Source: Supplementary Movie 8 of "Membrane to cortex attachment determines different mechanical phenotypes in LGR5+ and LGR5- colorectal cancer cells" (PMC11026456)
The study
The authors use organoids derived from a colorectal cancer patient, in which tdTomato is driven by the endogenous LGR5 promoter (a cancer stem cell marker). They compare the mechanics, adhesion and migration of cells and multicellular clusters with different LGR5 levels.

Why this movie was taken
It belongs to an assay of how tumour clusters interact with endothelium, with one movie each for LGR5-low, LGR5-medium and LGR5-high clusters. This one is the LGR5-low case. Human umbilical vein endothelial cells (HUVEC, green) were grown to a monolayer on a collagen I-coated 3 kPa polyacrylamide gel, and an organoid cluster was placed on top. LGR5+ cells are red (tdTomato); LGR5- tumour cells are unlabelled. The fluorescence appears over a greyscale transmitted-light image. Single panel, viewed from above. Imaging began 1 h after seeding, one frame every 40 min; the printed clock runs from 00:00 to 14:00 h. Scale bar 50 µm.

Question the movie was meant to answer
How does an LGR5-low tumour cluster behave on an endothelial monolayer over time, and does the monolayer around or beneath it change?

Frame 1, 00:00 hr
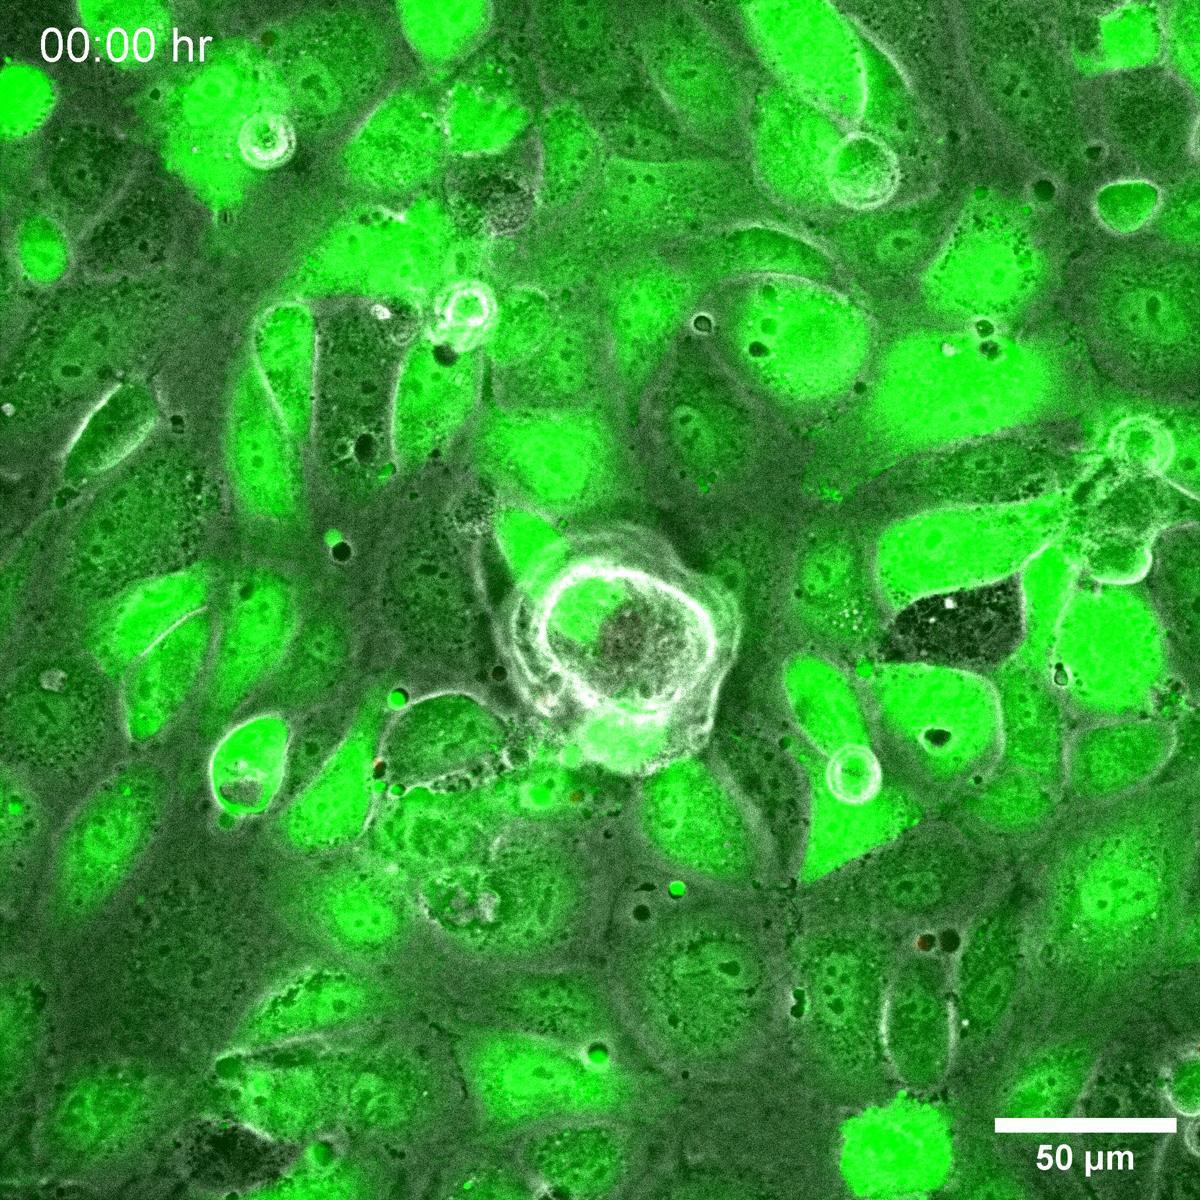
The system is a small colorectal tumour cluster newly landed on an endothelium, a model of the contact a circulating cluster makes with a vessel wall. HUVECs form the barrier: VE-cadherin junctions join neighbours, integrins hold them to the collagen-coated gel, and actomyosin tension is balanced across both. The tumour cells are held together by their own cadherin junctions, so the outcome depends on whether cluster cohesion or adhesion to endothelium and exposed matrix wins. The experiment asks whether an LGR5-low cluster stays compact, spreads or pushes between the HUVECs.

One hour after seeding, the cluster is still compact and raised, with a strongly refractile rim enclosing a body about 45 µm wide. Its core shows at most a trace of tdTomato, as expected for low LGR5 promoter activity. A thin, folded skirt surrounds it, possibly tumour cells starting to spread or endothelial edges pushed up against it; this view from above cannot separate the two. HUVEC signal overlaps the cluster and lies directly against its lower edge, so endothelium probably still extends beneath it. The surrounding monolayer is largely continuous, with flattened polygonal to elongated cells whose label varies widely, so dark patches need not be gaps. A few rounded cells sit on top, probably dying or loosely attached.

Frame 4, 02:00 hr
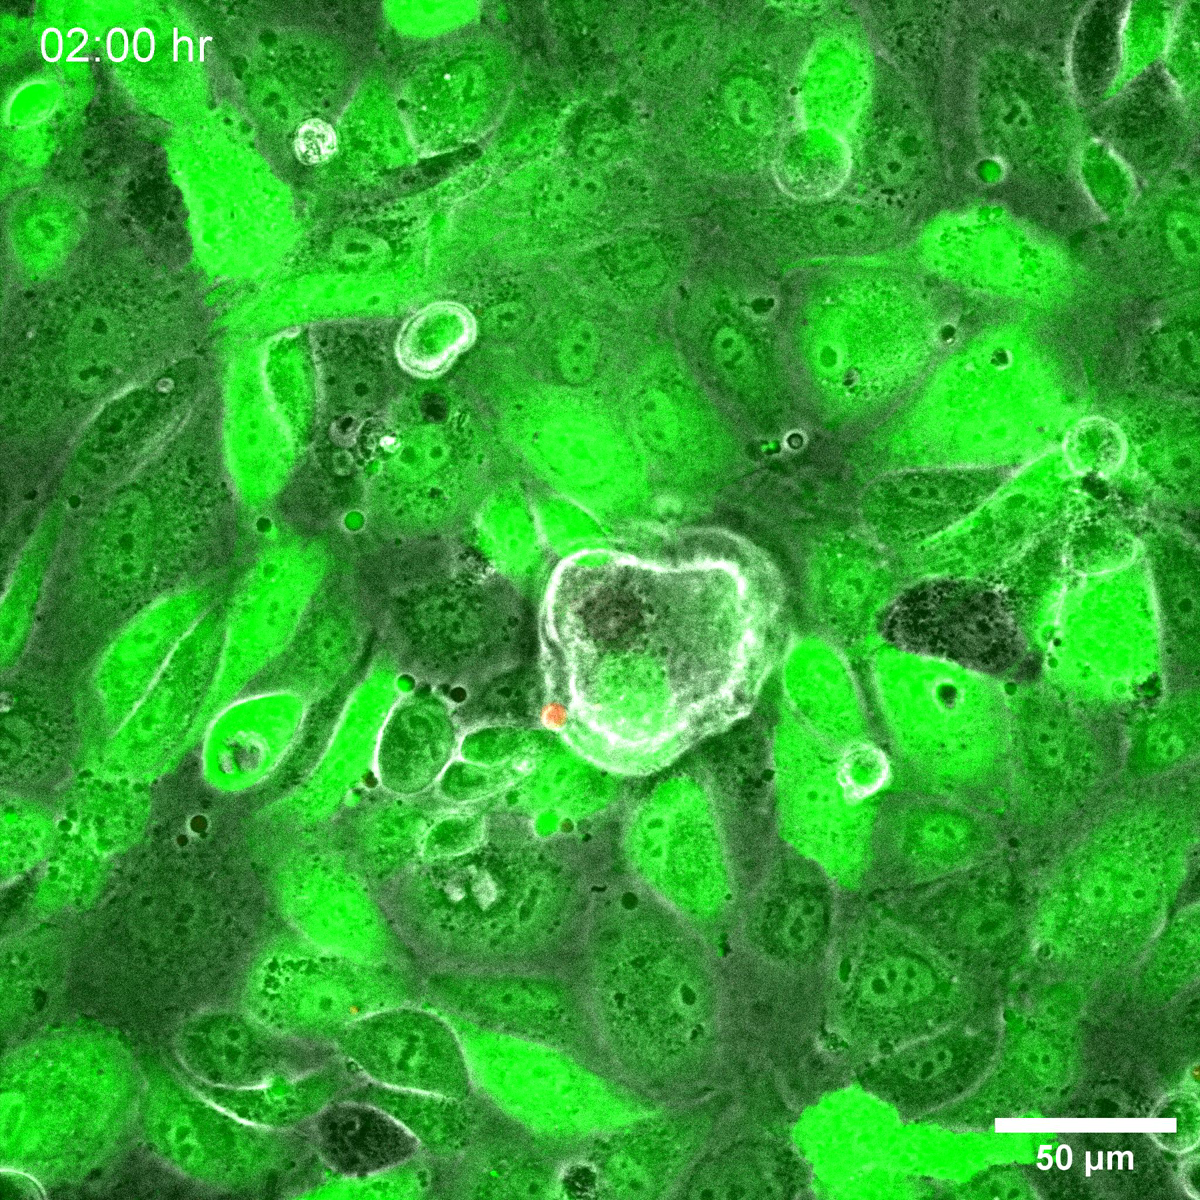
The cluster stays cohesive but is flattening, as its raised body broadens toward its margin. The refractile rim has gone from nearly round to lobed and indented, and the body it encloses has grown from about 47 by 38 to 56 by 52 µm, roughly half as much area again. The outer skirt grew far less, from about 67 by 71 to 73 by 71 µm. The tumour mass is thus probably settling outward onto a nearly stable footprint, an early step of attachment, although a change in the cluster's height could also move the rim. The skirt has drawn in on one flank and advanced on the other, toward the HUVECs it now almost touches, and the dark core now lies off-centre. Tumour cells are probably sliding past one another as cadherin junctions and cortical tension rearrange, while adhesion below pulls the edge outward.

HUVEC signal still overlaps the body, though in a different place, suggesting that endothelial cells shift beneath it without a clear opening forming. The wider monolayer also rearranges but remains largely continuous. A tdTomato-positive particle about 7 µm across appeared at the cluster margin by 01:20, more likely a shed fragment than an LGR5-positive cell.

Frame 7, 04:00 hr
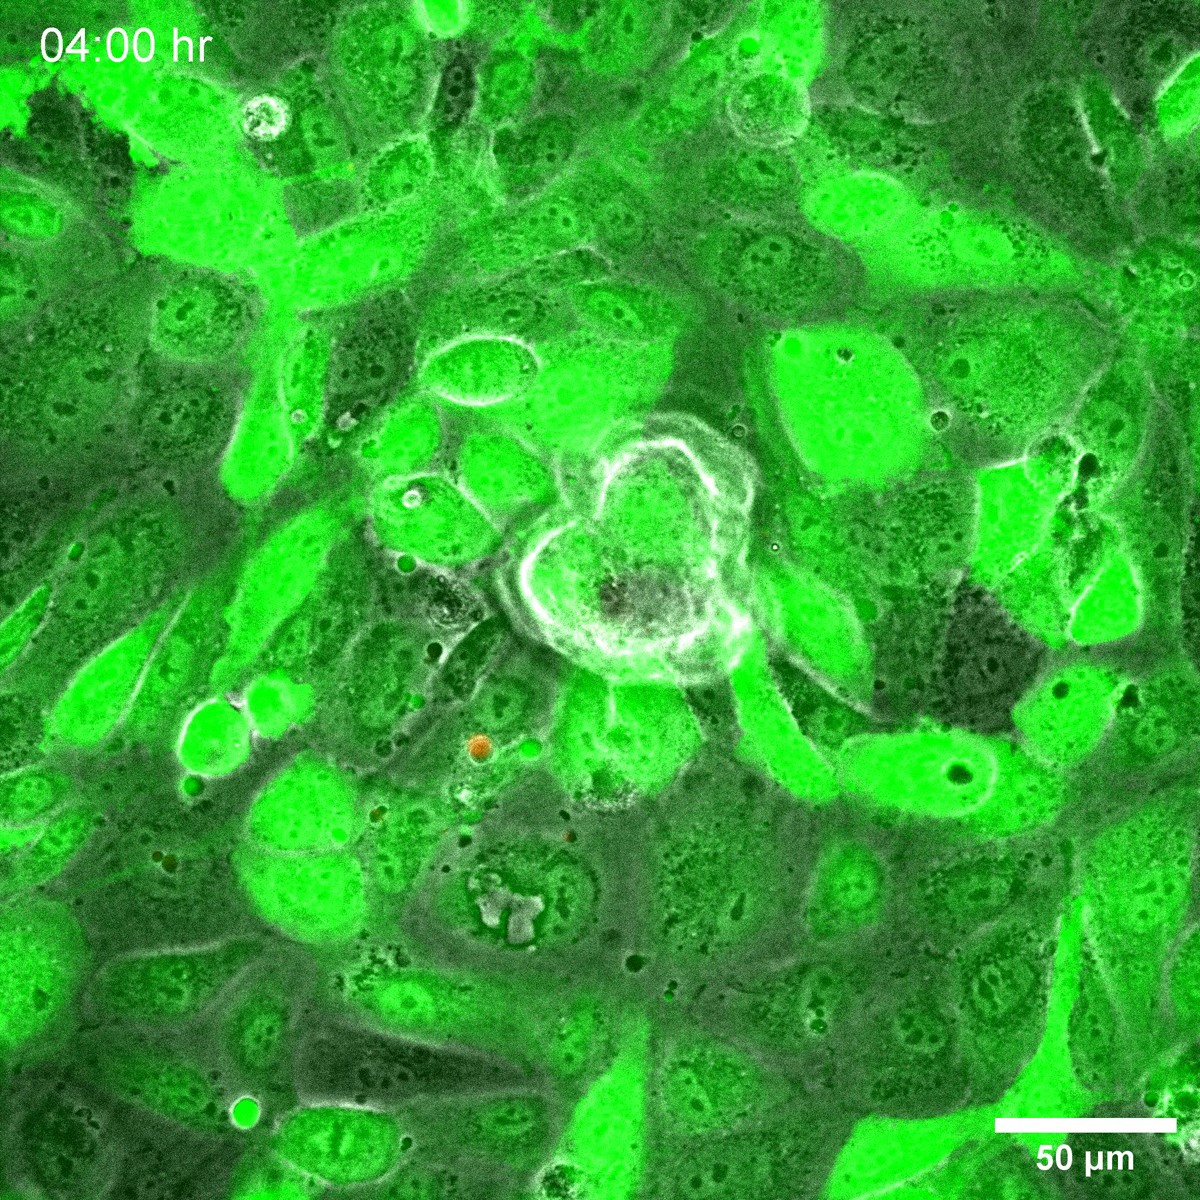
The cluster is now migrating and probably rotating over the endothelium as one cohesive unit. Its centre has shifted roughly 25 µm in 2 h, in steps of about 7-10 µm per frame, while debris in a nearby HUVEC moved far less, so this is travel across the monolayer. That pace, about 0.2 µm/min, is within reach of collective crawling. Its leading margin advanced as the opposite one withdrew, leaving a slightly larger footprint of about 75-80 µm across. The cleft that deepened between lobes and the dark core both moved the same way around the body, suggesting rotation rather than independent lobe extension. Tumour cells exchanging positions could contribute. Clusters of T84 colon carcinoma cells also rotate collectively on culture plates [PMC9943890], and in such clusters junctions may couple actomyosin-driven crawling.

The skirt travelled with the body, so it now looks more like tumour cell margin than displaced endothelium. The tdTomato particle was left behind, consistent with a loosely attached fragment.

HUVECs occupy the vacated ground, with no evident hole, and signal overlapping the lobes suggests endothelium still lies beneath. One elongated HUVEC now touches the cluster's edge. So far the cluster moves without visibly breaching the barrier.

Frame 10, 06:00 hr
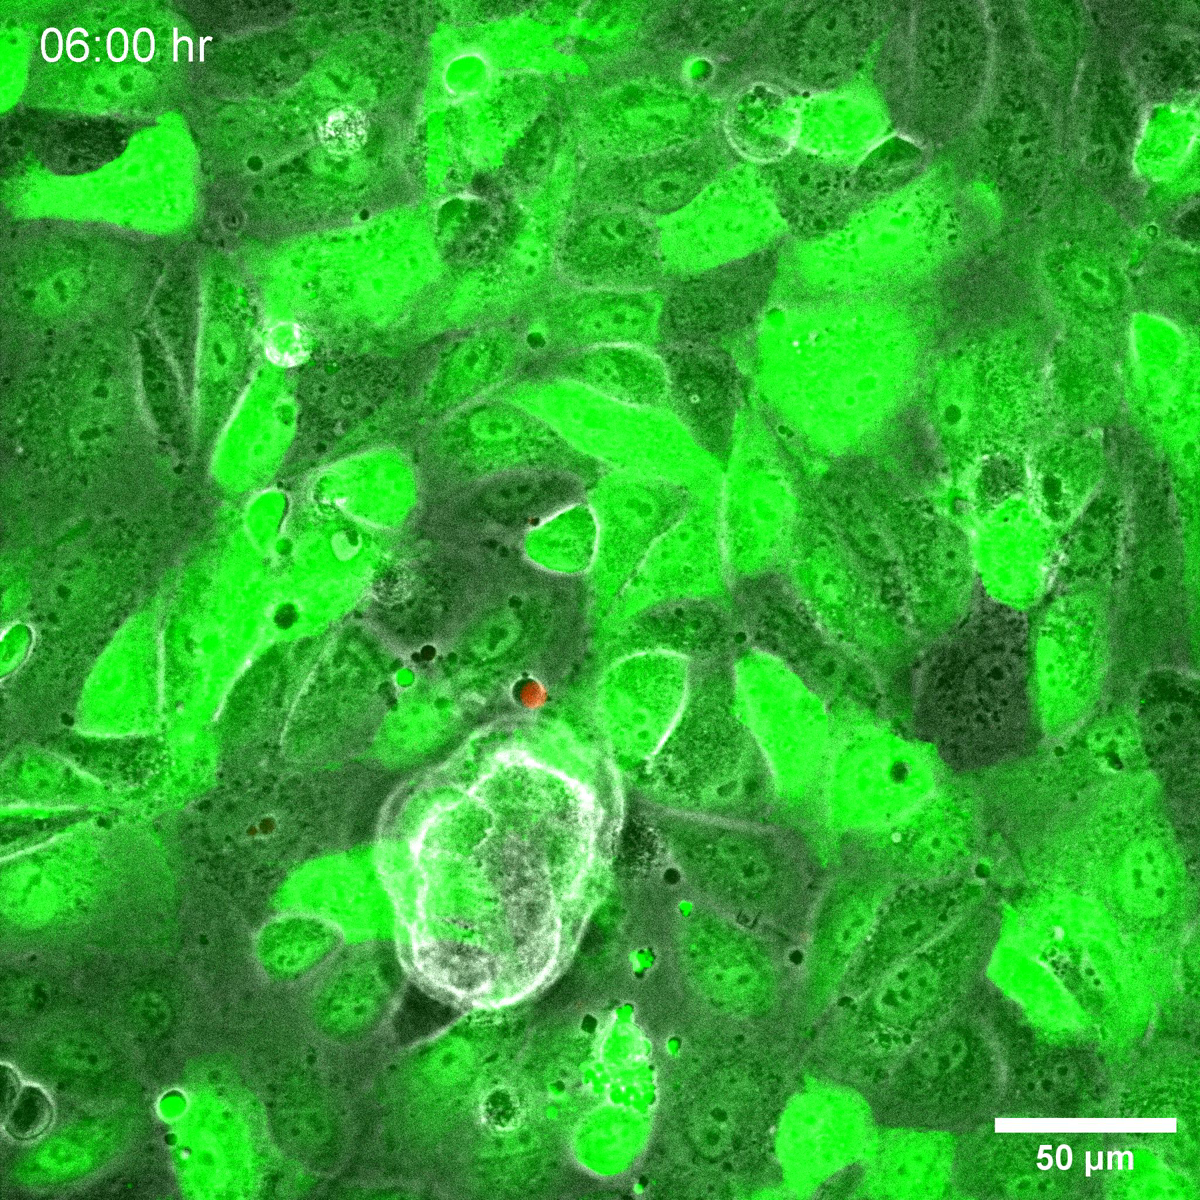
The cluster holds together but loosens its grip on the endothelium. It rotated slightly and changed shape nearly in place until 05:20, then by 06:00 lay about 95 µm away. Neighbouring HUVECs shifted far less, so the cluster itself moved. That pace, over 2 µm/min, far exceeds typical collective epithelial crawling; it more likely slid, rolled or briefly lifted and resettled, perhaps helped by medium flow. Its earlier steps never exceeded about 16 µm per frame, so this is a change of behaviour: slow movement that crawling can explain gives way to release.

HUVECs with visible borders fill the vacated ground. They could hardly have closed a footprint that wide within 40 minutes, so endothelium almost certainly lay beneath the cluster all along. Adhesion was thus weak by now, while tumour cell-cell junctions survived the move. The skirt travelled too, ruling out displaced endothelium.

The cluster, now oval in outline with its cleft still visible, overlies new HUVECs without an evident breach. A bright HUVEC nearby has become beaded and is probably dying, but nothing shows that the cluster caused this.

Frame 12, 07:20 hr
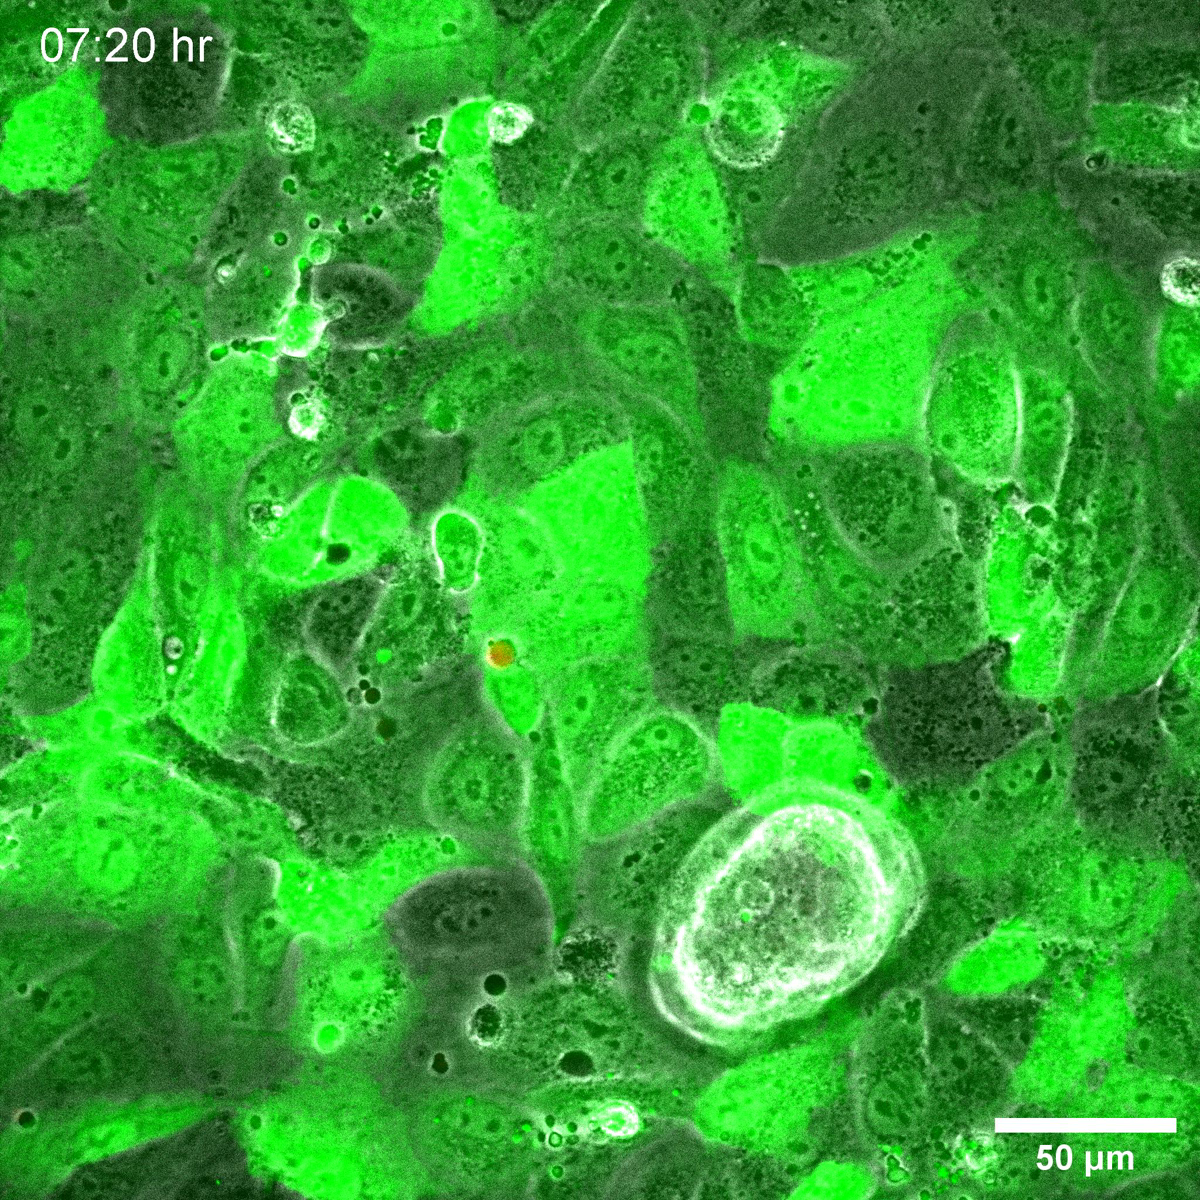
The cluster remains poorly anchored and makes a second large move across the endothelium, about 80 µm by 06:40, then only about 17 µm by 07:20. Its oval outline turns with each move while staying roughly 85-90 by 60-65 µm, and nearby HUVECs shift much less. This fits an intact aggregate sliding or rolling on weak, readily broken contacts, though the slower step could include crawling. Fast then slow travel suggests intermittent release and re-attachment, but passive flow could do the same.

The lobes and cleft have smoothed into an even rim. Tumour cells probably compacted as cortical tension and cell-cell junctions outcompeted adhesion below, although rolling could simply present another face. No tdTomato increase is evident in the cluster.

HUVECs with visible nuclei and borders again occupy the vacated ground, so this stay also left no evident hole. Several HUVECs far from the cluster have become beaded or fragmented, suggesting background endothelial death rather than damage confined to tumour contact.

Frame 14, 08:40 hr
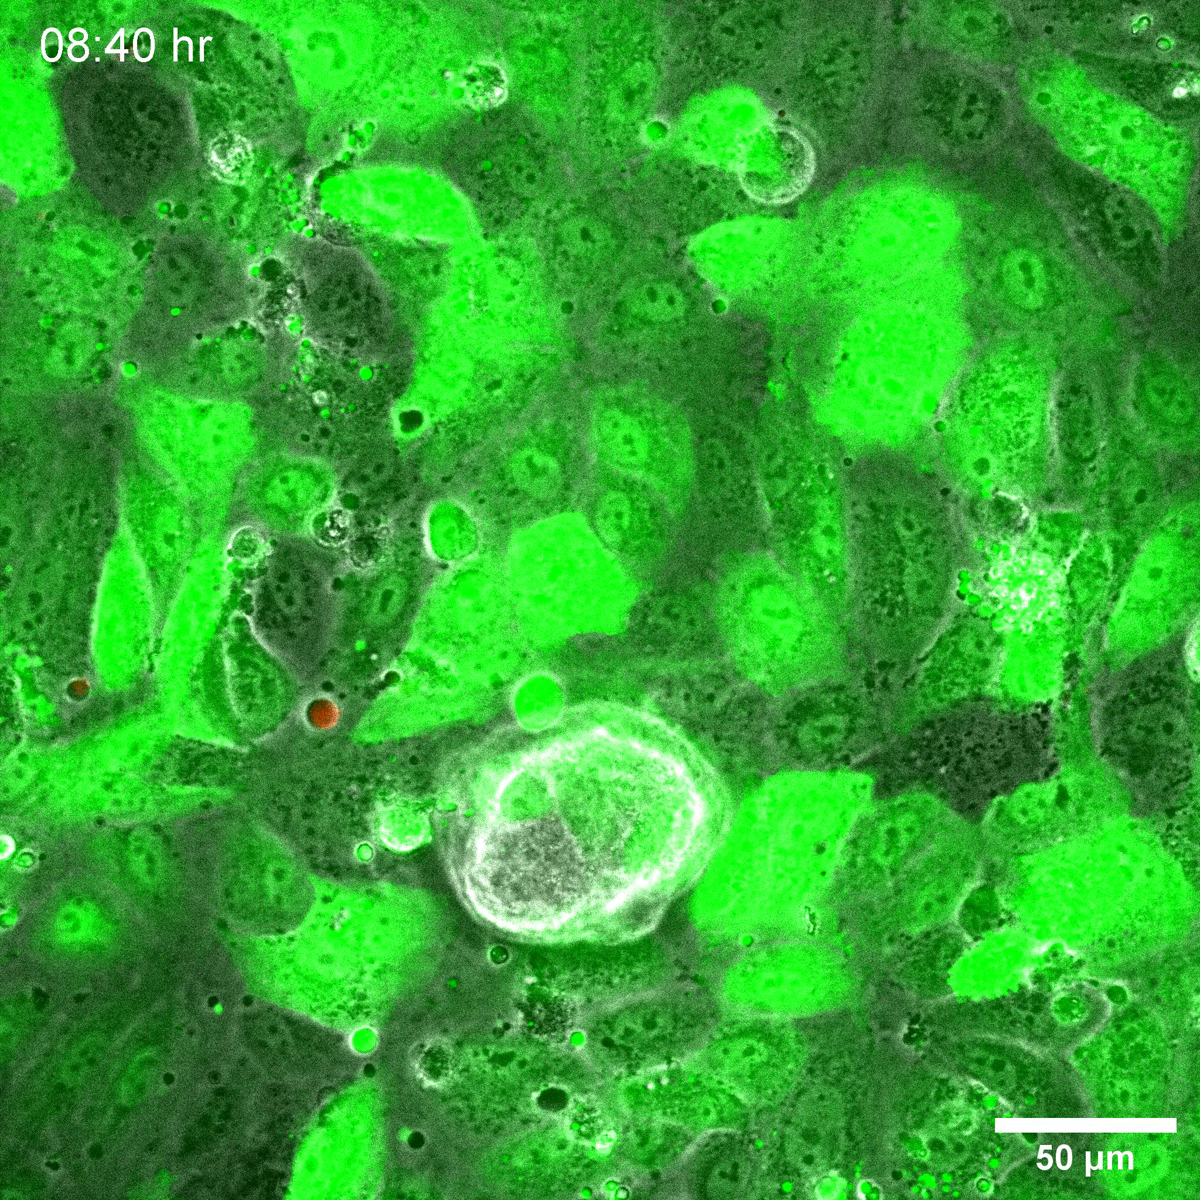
The cluster still fails to anchor, making a small step of about 23 µm by 08:00 and then a jump of roughly 67 µm back across the endothelium by 08:40. Debris nearby shifted about 11-16 µm in the same direction during the first step, so monolayer movement may have contributed; the jump again suggests release and resettling. The loose tdTomato particle drifted in a different direction, arguing against uniform flow as the sole driver. The cluster became angular and lobed at 08:00, then oval again, so cell-cell cohesion persists, though rolling could alter its outline.

HUVECs remain continuous over vacated ground. The sharply bounded dark patch beneath the cluster matches a weakly labelled HUVEC that was spread over about 45 µm there at 08:00, so it is probably not a gap. The part now visible is only about 28 µm across, so this cell may be contracting beneath the cluster, although the rim hides some of its edge.

Two HUVECs now beside the cluster had already rounded at 08:00, one with blebs, before it arrived. A third, far away, fragmented into blebs, consistent with apoptosis. Tumour contact therefore need not explain these changes.

